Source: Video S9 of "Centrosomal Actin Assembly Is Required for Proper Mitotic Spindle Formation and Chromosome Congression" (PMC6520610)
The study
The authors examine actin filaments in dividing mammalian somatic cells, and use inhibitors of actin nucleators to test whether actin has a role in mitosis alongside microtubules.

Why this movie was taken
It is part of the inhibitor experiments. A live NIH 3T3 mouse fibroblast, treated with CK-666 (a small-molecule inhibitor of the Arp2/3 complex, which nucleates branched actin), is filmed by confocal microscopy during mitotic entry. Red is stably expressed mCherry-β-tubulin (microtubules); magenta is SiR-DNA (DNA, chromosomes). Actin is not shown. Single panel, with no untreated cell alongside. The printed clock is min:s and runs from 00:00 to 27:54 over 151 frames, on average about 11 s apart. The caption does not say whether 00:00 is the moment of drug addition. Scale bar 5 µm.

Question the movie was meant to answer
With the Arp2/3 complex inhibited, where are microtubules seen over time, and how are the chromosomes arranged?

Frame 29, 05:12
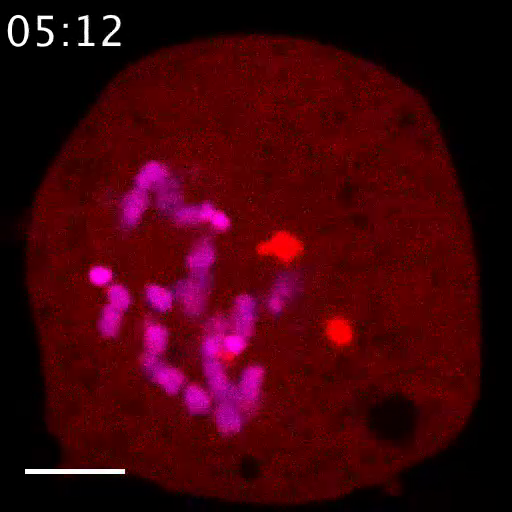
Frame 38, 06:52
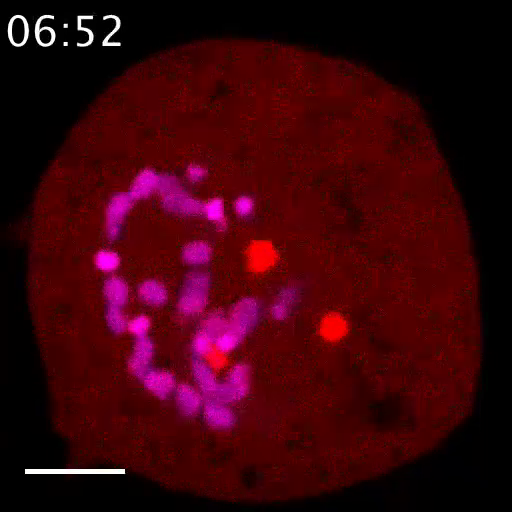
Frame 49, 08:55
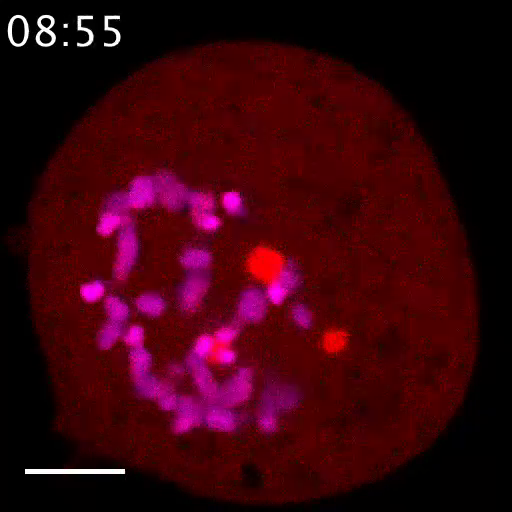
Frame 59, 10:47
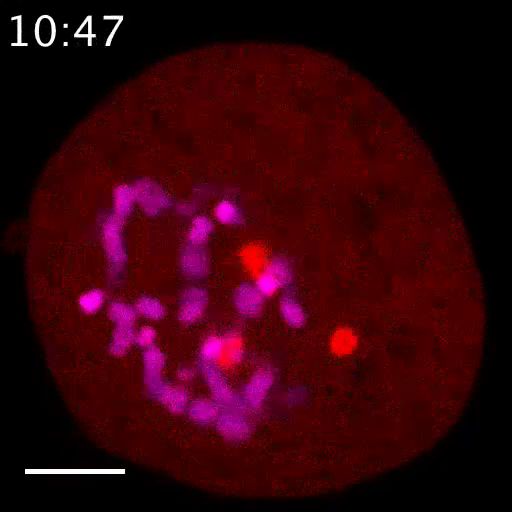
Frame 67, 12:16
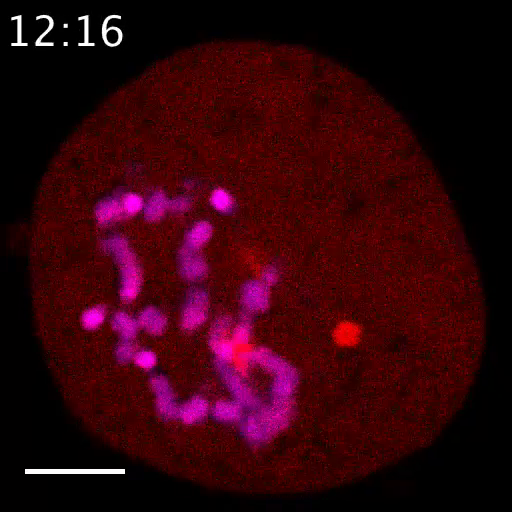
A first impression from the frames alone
A third microtubule focus, not a centrosome visible at the start, becomes the main chromosome-gathering site. Seen: a tubulin patch among the lower chromosomes (clear by 05:12) becomes a star with about five bright chromosome ends around it and arms pointing outward. The same layout returns after fading (about 21:23 and 27:54). Known: kinetochores can be gathered toward minus ends at centrosomes, at acentrosomal foci, or by kinetochore-nucleated fibres that become focused. Inference: chromosome-side assembly may take over when centrosomal asters are weak under CK-666. An extra centrosome, not rare in 3T3 cells, is the main ordinary explanation. The background predicts microtubule or alignment defects but not an extra focus.

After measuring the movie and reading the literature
Third microtubule cluster forms among chromosomes under CK-666
In one of two mouse cells filmed under an actin-branching inhibitor, a third cluster of microtubules appears among the chromosomes about five minutes into filming; the authors already marked it with arrowheads, and it holds only a few chromosome ends rather than gathering most of them.

The deciding tests are missing. Whether this cluster contains a centriole, where its microtubules start and whether the drug causes it need markers, z-stacks and counts that these files lack. What follows rests on one of two CK-666 cells.

In dividing cells microtubules grow mostly from two centrosomes, but chromosomes can also seed them. The first reader saw a third tubulin cluster among the lower chromosomes and suggested it becomes the main site gathering chromosomes.

The cluster is real. DNA is displayed as magenta and leaks into red, so I subtracted blue from red. For 13 frames tubulin at the chromosome cluster stays within noise (at most 1.3 times cytoplasm). A spot flashes at frame 16, weak arcs follow, and from frame 28 (about 05:00) a focus grows from 2.0 to 2.9 times cytoplasm in about two and a half minutes. It is lobed, whereas the right centrosome is round. Both centrosomes are seen alongside it until frame 61. It fades near frames 96-106 and is back by frame 116.

The stronger claim fails. A cross-shaped chromosome cluster stood there before any tubulin. Bright DNA spots within 1.5 um number 2.2 of 20.8 at first and 3.6 of 23.0 at the end; the DNA share within 2.5 um is 18% then 20%. Compared with random sites, the hub is not enriched in frames 28-107, only late.

The other CK-666 cell has no comparable focus. Its small spot is near noise for most of frames 68-84 and clear only around 86-92. None of three cells without CK-666 shows an isolated third focus, but only by eye; the automated check was incomplete.

The best reading is focused chromosome-side assembly, about 60%. An extra centrosome or fragment entering the plane, about 30%, is not excluded: the view changes around onset and there is one plane.

The source paper already shows this. Figure 3D presents the same cell with arrowheads on this focus and calls it chromatin-mediated nucleation; the Video S9 legend agrees. Fibres coalescing into poles without centrosomes are established elsewhere. Left unreported are the fading and return and a late small rosette, in one cell. As a side point, the Figure 3D DNA panels for 04:05 and 11:09 look interchanged relative to the movie.

Overall: a true observation, overstated in its main claim and published in its essentials.

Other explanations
1. Pre-existing extra centrosome or pericentriolar fragment drifting into plane: about 30%. For: view changes as the focus appears; it fades and returns; compact flash at f16; absent in the second CK-666 cell; extra centrosomes are not rare in 3T3 cells (general knowledge). Against: gradual growth after f28, lobed shape, neighbouring DNA recognisable across f27-31; focus changes do not rise with DNA change (r = -0.28; a weak test, since it ignores small z shifts). Not excluded.
2. Upper centrosome or its split half: about 4%. Against: focus and both centrosomes are visible together in f28-61 (the right one dims briefly at f52). After f65 the object tracked as the upper centrosome is weak, so its later identity is uncertain.
3. Colour bleed, saturation or compression: about 1%. Against: survives unmixing, and Fig. 3D shows it in the separate tubulin channel.
4. Stress or light damage giving tubulin aggregates or abnormal assembly: about 5%. For: strong bleaching and 28 min without spindle assembly. Against: the SMIFH2 cell, filmed 17 min, builds a spindle, though relative exposure is unknown.

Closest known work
Nearest: PMC6520610 (source, opened): same cell, same focus, same interpretation. Left as new: only the fading and return, and a late small rosette of chromosome ends, in 1 cell.
PMC9323100 (opened, passages): Drosophila kinetochore-driven microtubule regrowth; it reviews that mammalian and fly cells make microtubules at chromosomes/kinetochores, and that in cells without centrosomes or recovering from depolymerization k-fibres coalesce into poles through minus-end motors and binding proteins. Same kind of process; differs in organism and trigger, no CK-666.
PMC6545563 (opened, passages): CK-666 in HeLa at mitotic exit removes centrosomal actin and prevents the drop in centrosomal microtubules, the opposite direction at a different stage; no third focus in the passages read.
PMC11316031 (opened, passages): CK-666/CK-869 specificity; cites a report that CK-869 inhibits microtubule assembly directly; the cited title names CK-548 and CK-869, not CK-666.
PMC4447278 (abstract only): acentriolar MTOCs in Drosophila somatic cells.

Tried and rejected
Red-channel viewing alone (DNA bleeds into red). Treating frame 22 as onset (weak arcs; steady signal from frame 28). Calling it the main gathering site (about 1 in 6 bright DNA spots at most, no excess over random in f28-107, and the cluster precedes the tubulin). Vacuole darkness as a focal-plane proxy (window included cell edge or outside; discarded). Automated puncta scan in SMIFH2 and DMSO: not a clean control because spindle fibres overlap DNA, and the printout was cut off before DMSO, so that test is incomplete and those movies were judged by eye. Noise control for the mmc8 punctum became unreliable after about f94, when the control region's own values rose.

